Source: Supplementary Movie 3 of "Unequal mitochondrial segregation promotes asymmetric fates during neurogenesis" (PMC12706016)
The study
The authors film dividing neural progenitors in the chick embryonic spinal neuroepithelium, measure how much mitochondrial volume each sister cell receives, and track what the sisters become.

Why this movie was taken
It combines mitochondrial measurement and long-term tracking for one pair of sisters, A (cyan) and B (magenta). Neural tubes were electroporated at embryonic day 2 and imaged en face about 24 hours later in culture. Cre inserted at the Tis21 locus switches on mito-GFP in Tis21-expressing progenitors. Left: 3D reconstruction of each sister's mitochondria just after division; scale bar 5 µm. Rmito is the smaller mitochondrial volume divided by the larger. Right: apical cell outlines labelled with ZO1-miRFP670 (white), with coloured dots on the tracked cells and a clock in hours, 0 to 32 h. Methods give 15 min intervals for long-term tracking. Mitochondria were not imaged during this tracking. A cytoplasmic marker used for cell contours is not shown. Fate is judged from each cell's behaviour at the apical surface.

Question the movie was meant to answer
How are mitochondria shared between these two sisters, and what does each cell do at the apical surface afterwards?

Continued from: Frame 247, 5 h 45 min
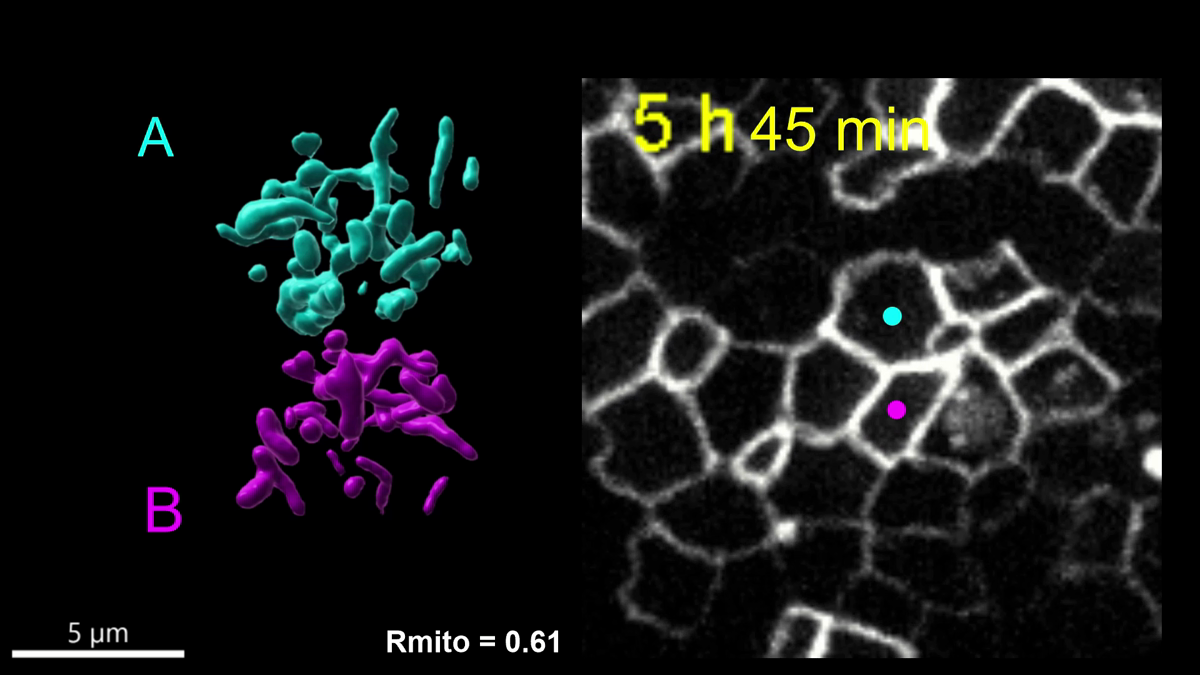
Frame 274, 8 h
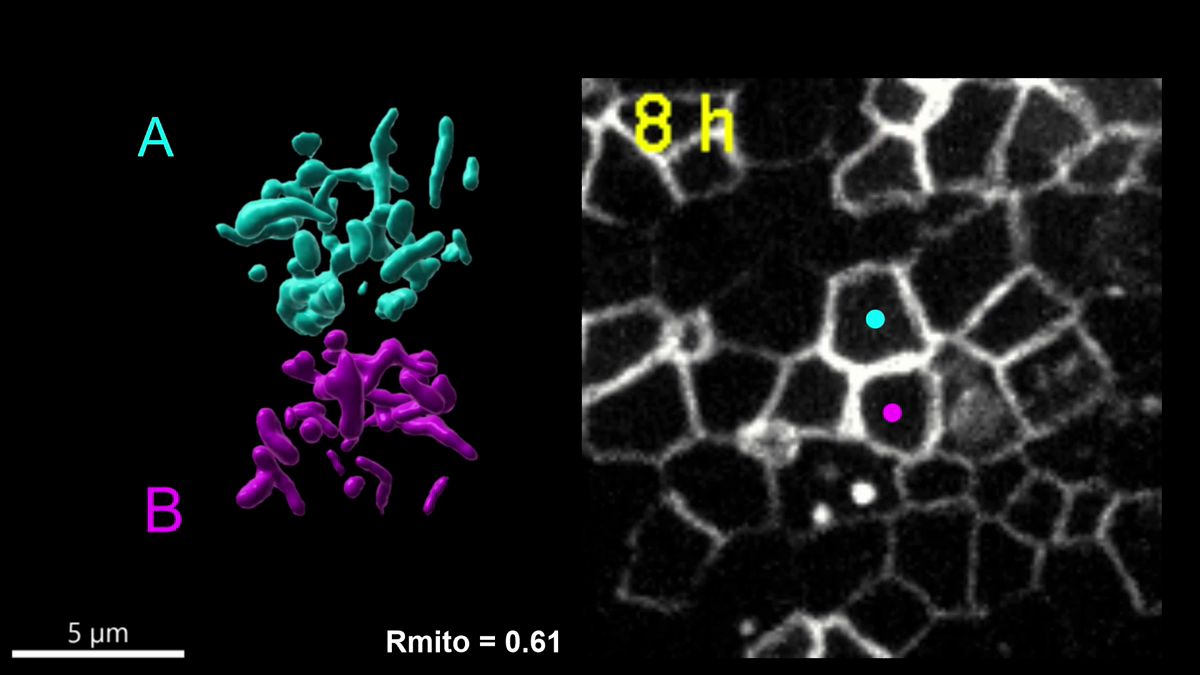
A tiny cell beside the A–B contact appears to leave the lumen, while both sisters stay anchored. Its small ring closes to a ZO1-dense knot by about 6 h 45 min, then merges into a shared vertex where its neighbours meet. Complete apical constriction with junctions resealing behind it fits a delaminating neuron, although extrusion of a dying cell, or a focus change, could look similar. Two other unmarked rings also tighten or fill with ZO1 signal by 8 h, so apical constriction is probably under way in several cells here.

B narrows between 6 h 15 min and 7 h as the flanking cell broadens, then widens to a compact near-square by 8 h as that cell narrows. This reciprocity favours neighbours trading area through shared junctions over B's own withdrawal. A ends slightly smaller than at 5 h 45 min and angular, so the sisters' areas draw closer. B's ZO1 border remains intense, but B has not followed the constricting cells; fate stays open.

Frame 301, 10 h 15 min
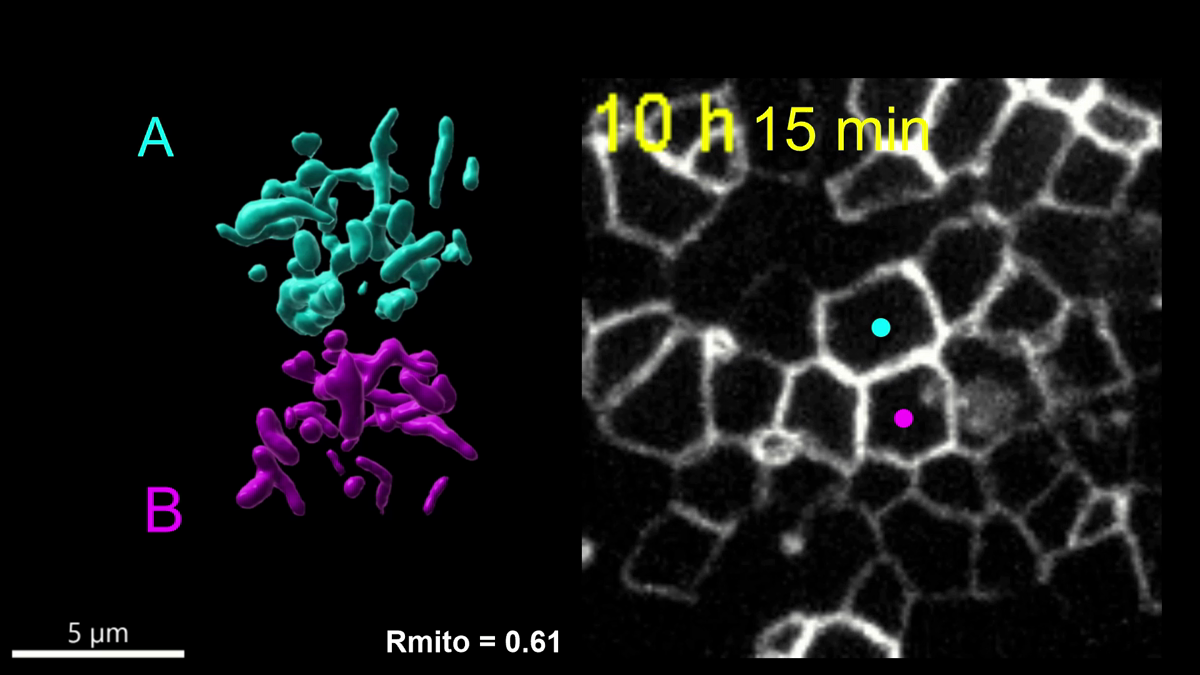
A and B are both enlarging their hold on the lumen, so neither is following the constricting cells nearby. A's apical face widens by 9 h 15 min and stays broad. B's gain comes more gradually and is clearest at 10 h 15 min, when its near-square has become a fuller polygon. The flanking cell also ends larger, so B's growth this time is not a simple trade with that cell. Both sisters remain angular, which suggests interphase expansion rather than mitotic rounding; in progenitors it could precede division, but it does not prove fate.

A's large neighbour opposite the flanking cell resolves into a smaller polygon, and a short junction linking it to B's hazy neighbour lengthens. Junction remodelling around A is probably making room, although changing tilt may affect these faint outlines.

Of the two unmarked rings, one tightens to a tiny ZO1-rich ring, as expected before delamination, while the other persists without exiting.

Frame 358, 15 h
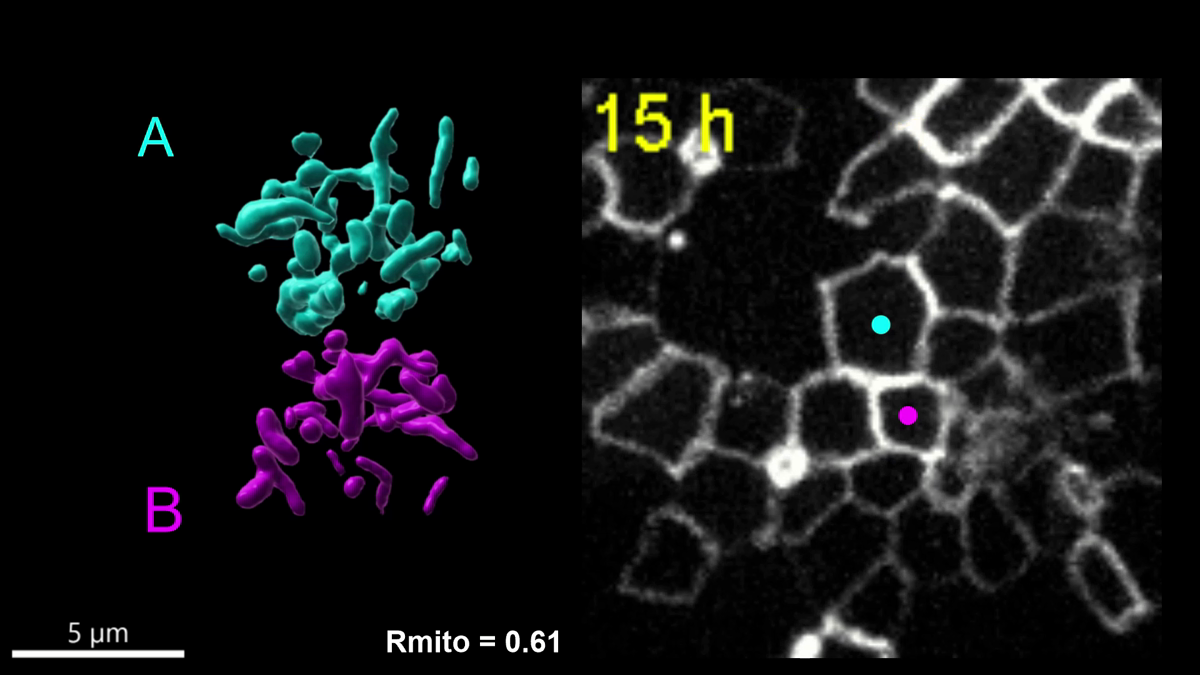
B now begins a sustained loss of apical area while A keeps its own, which makes this the clearest divergence so far, though not yet a withdrawal. B first fluctuates: it is smaller at 12 h 45 min and broader with a blurred border at 13 h 30 min. From about 14 h it shrinks at nearly every step, and by 15 h it is a compact square with a strong ZO1 border, some 40% smaller than at 10 h 15 min. Its gain at 10 h 15 min was therefore reversible. Early neuronal constriction would look like this, but so would crowding. A grows taller by 11 h 15 min and stays large and angular, ending only slightly narrower, with no mitotic rounding.

Crowding is plausible because B's hazy neighbour becomes crumpled around 13 h 30 min, and a small cell is then distinct between A and the larger cells. Division or junction rearrangement could explain it; surface folding obscures which.

The tiny ring across the flanking cell's neighbour disappears between 14 h 15 min and 15 h, leaving a clean junction, consistent with delamination. The other ring narrows to a ZO1-dense spot with a pinhole opening.

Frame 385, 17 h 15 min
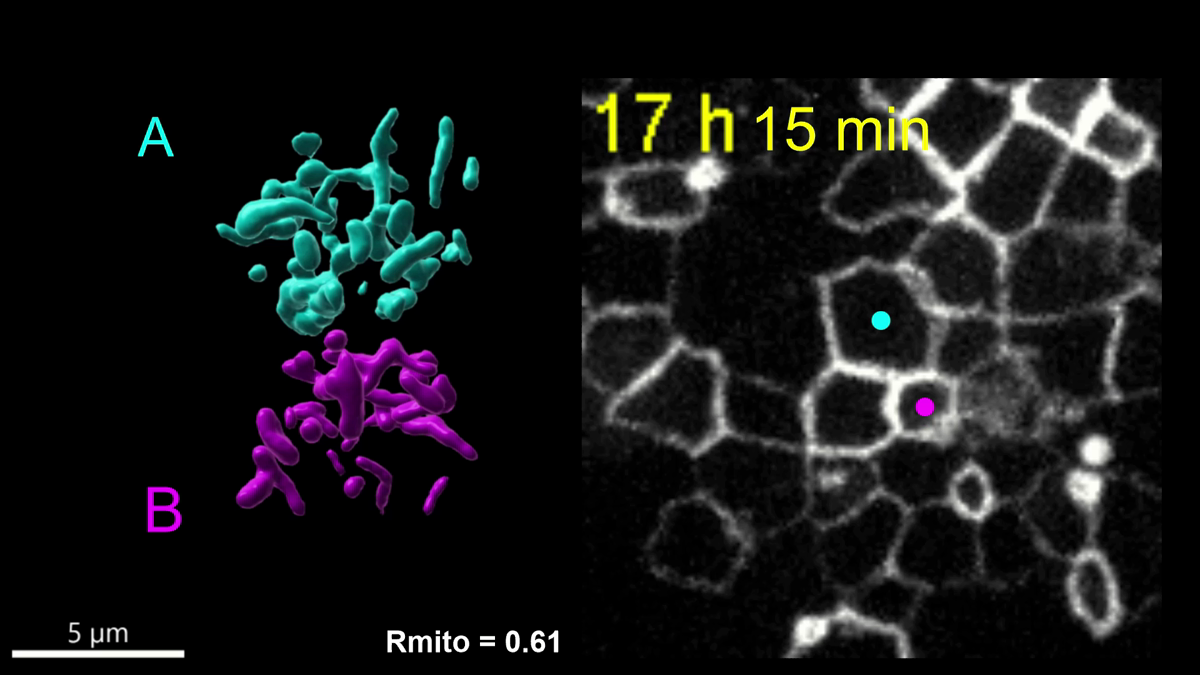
B is now closing down its apical face while A keeps its own, so the divergence seen at 15 h persists and strengthens. B's compact square becomes a smaller, rounded ring by 17 h 15 min, about a third smaller, its ZO1 border thick around a shrinking opening. This is what early constriction of a future neuron would look like. Actomyosin probably drives it: inhibiting myosin light-chain kinase in chick spinal slices stops most cells poised to delaminate from constricting (PMC5653239), but myosin is not labelled here. The flanking cell fluctuates without net growth, so B's lost area is not simply passing to it as in earlier reversible exchanges, although B's blurred far border makes its exact size uncertain. B is still anchored, so this is not yet exit. A stays broad and angular, with no mitotic rounding.

The ZO1-dense spot at the flanking cell's corner shrinks gradually and is gone by 17 h 15 min, its neighbours meeting at clean junctions, consistent with another delamination. Near B, another unmarked cell has meanwhile resolved into a small ZO1-rich ring, so B's constriction would fit an area where several cells are closing apically.

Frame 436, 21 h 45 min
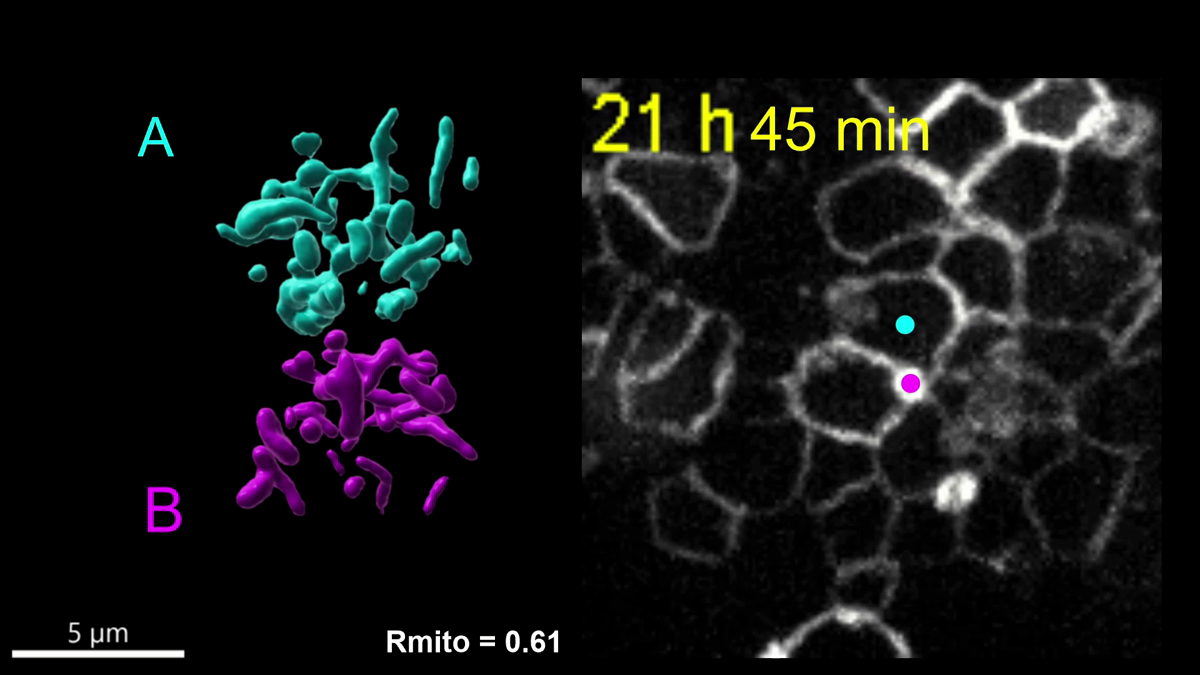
B is now committing to apical constriction, the course expected of a future neuron, while A keeps an open face at the lumen. B's opening is still a ring at 19 h 15 min, shrinks to a pinhole by 19 h 30 to 19 h 45 min, and is closed or nearly so by about 20 h 15 min, when only a sliver of dark interior can remain beside the tracking dot, which could hide a minute opening. A ZO1-dense knot is left, and by 21 h 45 min it is a smaller spot where A, the flanking cell and their neighbours converge. Its junctional belt is probably cinching shut, crowding ZO1 into less perimeter, but the persisting spot means B is still attached, so exit is not yet shown.

The flanking cell gains little while B closes; it then shrinks and crumples, and expands only after B's opening has gone. That argues against a simple exchange of area and for B's own contraction.

A ends smaller and rounder, but its border opposite B has blurred, so tilt may contribute; it is neither constricting to a ring nor clearly entering mitosis. Of two nearby unmarked rings, one closes to a spot and vanishes, consistent with delamination, and the other tightens to a ZO1-dense blob.

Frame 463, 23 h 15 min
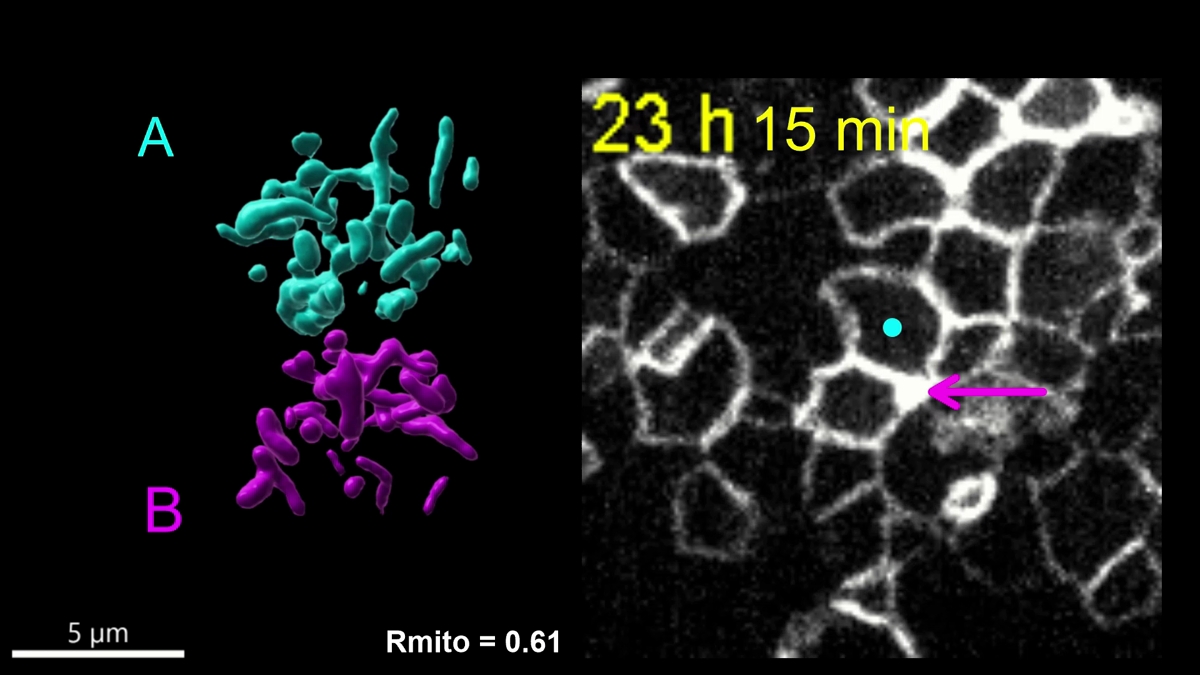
B's apical end has collapsed to an apparently closed ZO1-dense point, the last stage before a future neuron lets go of the lumen. The rounded knot becomes a wedge filling the corner where A, the flanking cell and their neighbours meet by 22 h 45 min, and no opening is visible. The authors replace B's dot with an arrow there, presumably to mark delamination. Residual junctional ZO1 is probably being drawn into the neighbours' shared vertex, but the spot persists at 23 h 15 min, so full detachment is not yet visible. That last frame is brighter everywhere, so its intensity says nothing about ZO1 amount and it could hide a minute opening.

A keeps an open, angular face; its blurred border sharpens, supporting tilt as part of its earlier apparent rounding. The flanking cell shrinks again without B reopening, so B no longer trades area with it.

The nearby unmarked blob reopens into a small ring, showing that tight constriction alone does not guarantee exit.

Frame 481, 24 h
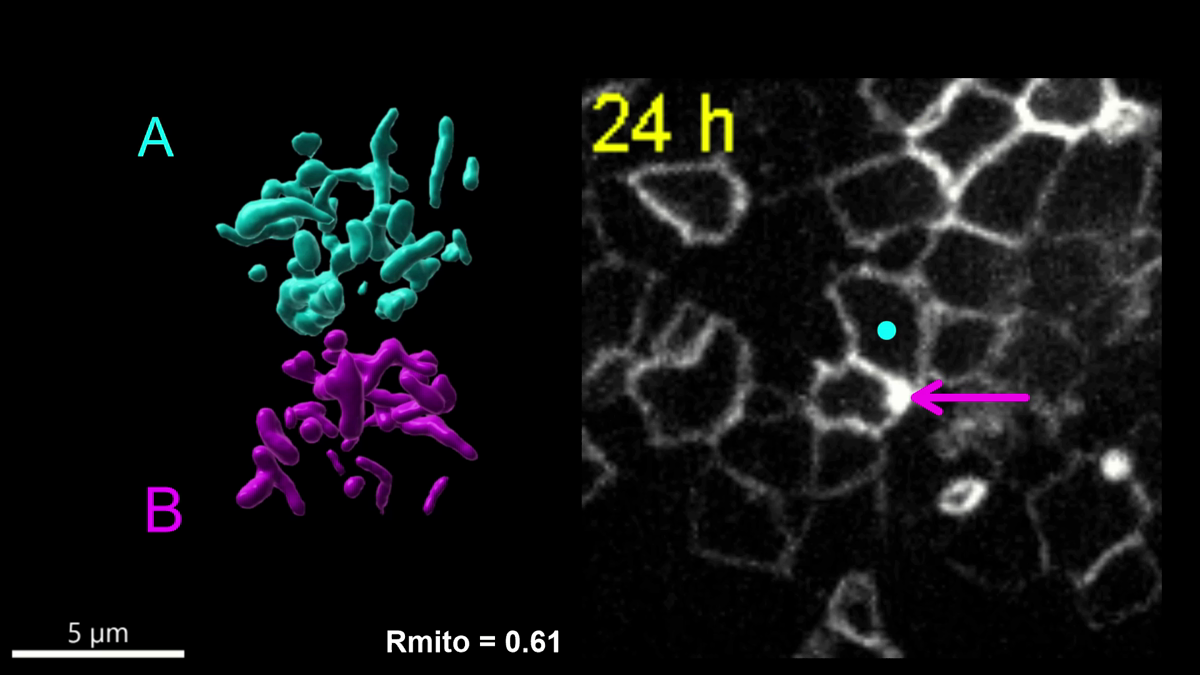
B is still holding on to the lumen by a tiny, nearly closed apical end, so the final release of this presumptive neuron is slow. At 23 h 30 min its ZO1-dense knot is round and shows a faint pinhole, then looks solid again by 23 h 45 min and remains a compact spot at 24 h. B probably retains a cinched junctional belt that must still be dismantled or shed, while its neighbours keep the epithelium sealed around it.

A stays open and angular but becomes somewhat narrower, as the small cell wedged between it and the hazy neighbour broadens. Their shared border blurs, so tilt may contribute. The flanking cell loses about a quarter of its face and crumples while still touching B's spot, without B regaining area. A shows neither mitotic rounding nor closure to a ring.

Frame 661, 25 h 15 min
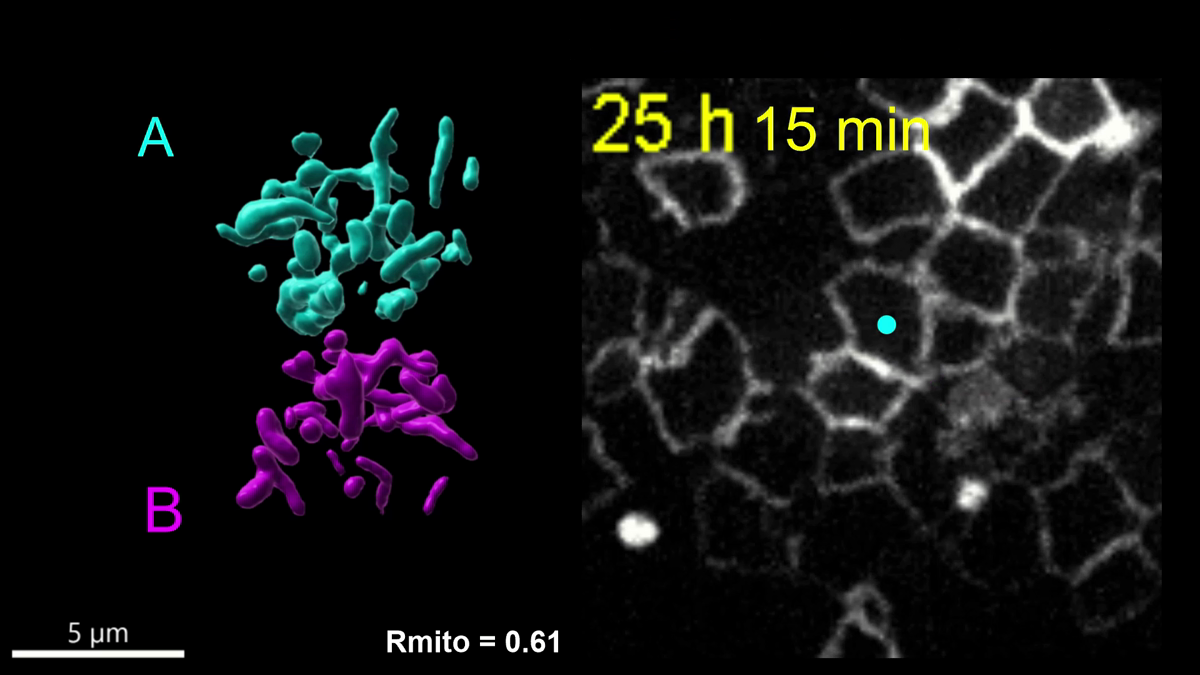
B has now let go of the lumen, completing the withdrawal expected of a newborn neuron. Its ZO1-dense spot is still solid at 24 h 30 min, breaks into smaller pieces at 24 h 45 min, and is gone at 25 h and 25 h 15 min. A and the flanking cell instead share a clean border running to a sharp vertex where B was, so the neighbours have probably zipped their junctions together as B shed its apical tip, keeping the epithelium sealed. A small speck beside the flanking cell at 25 h might be shed material, but it cannot be traced to B. B's opening had essentially closed by about 20 h, so release took roughly another four and a half hours, with the last break-up taking under half an hour. The authors score B as a neuron from this exit; no neuronal marker is shown, but the slow constriction fits delamination better than abrupt loss of a dying cell.

A stays apically anchored, open and angular, with no mitotic rounding. If B did inherit the smaller mitochondrial share, as the reconstruction suggests, that share went to the neuron, though one pair cannot show cause.

The unmarked ring that had reopened tightens again to a dense spot.

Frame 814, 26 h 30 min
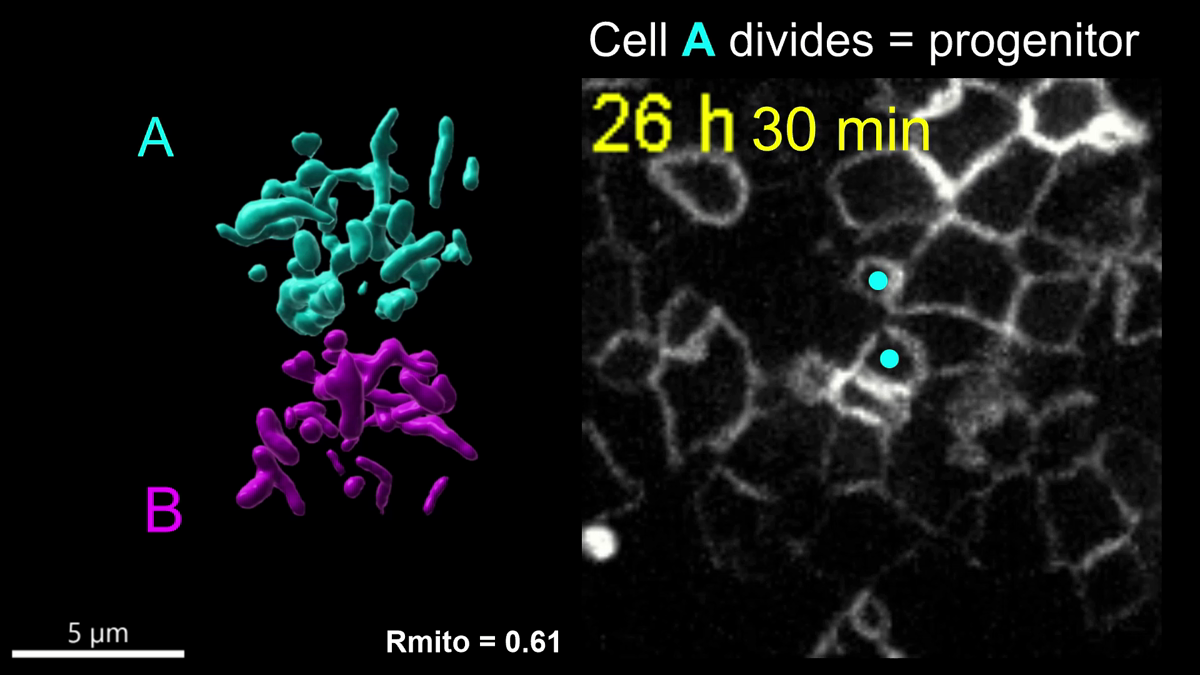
A has divided at the lumen, the behaviour that defines it as a progenitor, and the cell flanking it has apparently divided in the same step. A is still angular at 25 h 30 min; its face then enlarges by nearly a quarter and rounds by 26 h as its ZO1 border blurs. By 26 h 15 min two small rings replace it, so cytokinesis fell within a single 15 min step. Mitotic cortical tension probably drove the rounding, while bulging or tilt of the surface could explain the blur. A border between two neighbours now runs into the gap between the daughters, as if the cleavage furrow drew neighbouring junctions inward.

The flanking cell's single hexagonal outline also swells and blurs at 25 h 45 min. By 26 h 15 min two small, thick-walled ZO1-rich cells sit side by side in its place: a slit against A's daughter and a hazy ring beyond it. No small ZO1-rich cell lay there before, so these are probably its two daughters, although the blur hides the furrow itself.

Both of A's daughters persist at 26 h 30 min, the one next to the slit larger. Their small faces resemble those of A and B just after birth, so they do not yet predict neuronal exit.

B left and A cycled again about 26 h after birth: a progenitor–neuron pair. A's apparently larger mitochondrial share thus accompanies progenitor fate, a correlation in one pair.

